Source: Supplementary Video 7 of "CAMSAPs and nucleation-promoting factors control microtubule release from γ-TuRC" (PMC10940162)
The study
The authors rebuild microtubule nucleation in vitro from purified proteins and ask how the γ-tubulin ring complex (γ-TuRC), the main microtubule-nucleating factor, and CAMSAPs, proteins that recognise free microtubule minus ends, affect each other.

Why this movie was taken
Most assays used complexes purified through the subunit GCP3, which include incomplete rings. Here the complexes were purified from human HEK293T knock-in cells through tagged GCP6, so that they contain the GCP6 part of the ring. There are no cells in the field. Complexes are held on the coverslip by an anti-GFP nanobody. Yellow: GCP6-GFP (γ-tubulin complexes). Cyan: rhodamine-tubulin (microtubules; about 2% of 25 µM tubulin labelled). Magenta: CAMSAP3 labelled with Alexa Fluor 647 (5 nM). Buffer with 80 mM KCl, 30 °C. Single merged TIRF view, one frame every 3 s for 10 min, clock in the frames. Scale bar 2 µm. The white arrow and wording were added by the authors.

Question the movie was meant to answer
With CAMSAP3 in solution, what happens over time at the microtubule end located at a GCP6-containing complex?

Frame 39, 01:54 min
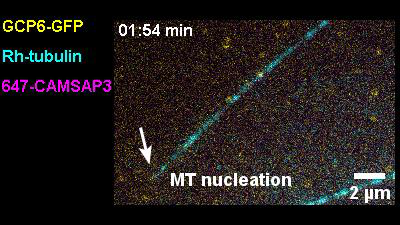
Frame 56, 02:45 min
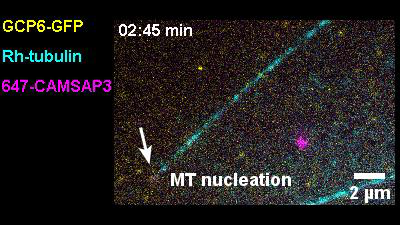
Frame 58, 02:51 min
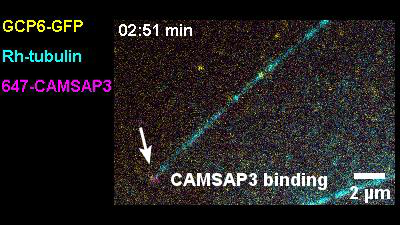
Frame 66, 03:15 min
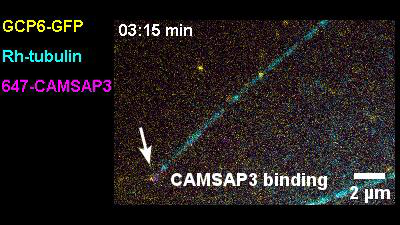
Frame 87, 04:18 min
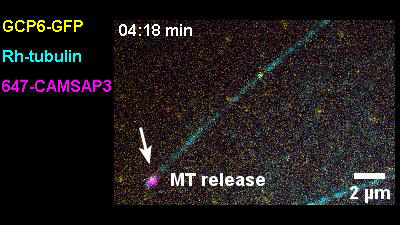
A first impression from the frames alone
Two-phase CAMSAP3 loading: a weak plateau of about 40 s, then a rise before visible elongation. CAMSAP3 stays weak from about 02:48 to 03:24, then brightens over roughly 40 s with hardly any movement. Loading limited only by new lattice should track elongation, so a rise at a nearly fixed length suggests more sites opening within the cap (protofilaments detaching one after another) or cooperative binding. Growth below the resolution limit could also supply sites. The shape of this curve carries information about how the cap opens.

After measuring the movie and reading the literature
CAMSAP3 waits, then brightens as growth begins
In one filmed event a little CAMSAP3 sits on the capped microtubule end for about 40 seconds and then brightens; this most likely marks growth too short for the microscope to resolve, but the first step of brightening cannot be assigned to growth with certainty.

First, what went against my reading. In the only other event where I could test it (Video 3, lower left, 20 s), tubulin did not measurably rise with CAMSAP3, and brightness rose one frame before the spot shifted. In the main movie, part of the apparent outward shift is image drift: at frames 72-76, when CAMSAP3 has already risen about 1.7-fold, the net shift is not significant. The claim is therefore narrow: one event at 3 s sampling.

In that event CAMSAP3 arrives at about 02:42, holds a weak level for about 40 s (frames 57-69), then brightens from 03:27. Focus and bleaching do not explain it, since GCP6-GFP and the old lattice stay flat. A plateau with a break is preferred up to frame 79 but not in longer windows.

The reader inferred that sites open at nearly fixed length. Fixed length is not established. The spot is about 0.4 µm wide, so the edge cannot report shorter growth. Tubulin signal at the spot gains 76 units (42-115) in the early rise while neighbouring lattice is unchanged, at a CAMSAP3 ratio (0.30) compatible with plainly elongated lattice (0.37). A free CAMSAP3 blob shows almost no such signal, and CAMSAP3 arriving at a non-growing end in Video 5 adds none. After drift correction the spot still moves outward by about 0.6 px at frames 77-79 and about 1 px at 80-82. The last part of the rise overlaps elongation visible from about 04:06, before the 'release' label at 04:18.

The simplest account is ordinary: few sites fill, the end waits, elongation starts below resolution, and CAMSAP3 decorates new lattice (about 60%). Two of five other movies opened show weak-then-bright CAMSAP3 accompanying enlargement; Video 5, without elongation, shows no second rise.

The source paper already gives this sequence: wait times of 50-350 s (Fig. 3j), a faint line before the growing cone (Fig. 3m), and a model in which a few CAMSAPs join a partly uncapped end that then grows and releases (Fig. 8f). The nearest other opened papers describe gaps at the cap and growth-limited decoration. What is left is one intensity trace and a caution that edge-based timing may date elongation up to about 40 s late, if the brightening is growth.

Untested: whether the added tubulin is polymer, how many protofilaments take part, and which comes first. Fixed-length site opening and cooperative binding remain possible, especially for the first step.

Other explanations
1. More sites opening in the cap at fixed length (reader's lead), about 17%. For: step-like levels, no significant net shift at frames 72-76, Video 3 brighter one frame before its shift. Against: tubulin gain, net shift later in the rise.
2. Cooperative CAMSAP3 binding or condensation, possibly recruiting unpolymerised tubulin, about 13%. For: would give cyan without length; CAMSAP2 co-condensates that nucleate are reported (PMC9239687, abstract only). Against: Video 5 holds a flat level for about 8.5 min.
3. Focus, bleaching or drift making the rise, about 4%: GFP and old lattice flat. Drift does account for part of the apparent movement.
4. Display effects, about 6%: saturation compresses only the late rise; leak controls null, though Video 5 has other display scaling, clipped pixels, and an anticorrelated fluctuation slope (-0.26), so it is an imperfect control.

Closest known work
Nearest, opened: PMC10940162 (source). Same event, same sequence in Fig. 3m and model Fig. 8f, wait times in Fig. 3j. Left over: the CAMSAP3 intensity trace of one event and the caution that a visible edge may date elongation late.
PMC11099078 (passages opened): asymmetric γ-TuRC-capped ends with broken contacts; CAMSAP2 binds selectively there. Structural basis for weak first binding; no loading kinetics in these passages.
PMC9998277 (passages opened): CAMSAP3 stays on lattice grown at the minus end and each new end offers sites; no γ-TuRC cap in its model.
PMC9930161 (abstract only): γ-TuRC cap lifetimes. PMC6868217 (abstract only): CKK end recognition. PMC9239687 (abstract only): CAMSAP2 condensates that nucleate.

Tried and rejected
Repeated frames (none). Focus or bleaching. Saturation (late only). Colour leak (null in checks, with the limits stated). Smooth ramp from first binding (worse to frame 79, not distinguishable or better in longer windows). Uncorrected centroid shift as evidence: partly drift, reduced accordingly. Target GFP centre as a drift reference: too noisy (0.3 ± 0.2, 0.56 ± 0.16, 0.28 ± 0.32, 0.93 ± 0.24 px). Step counting: uncalibrated and window-dependent. Tubulin gain in Video 10: not testable, the cyan channel also holds mCherry proteins. Tubulin gain in Video 3: tested, not found. First drift script failed on a software error and was rerun as a check.

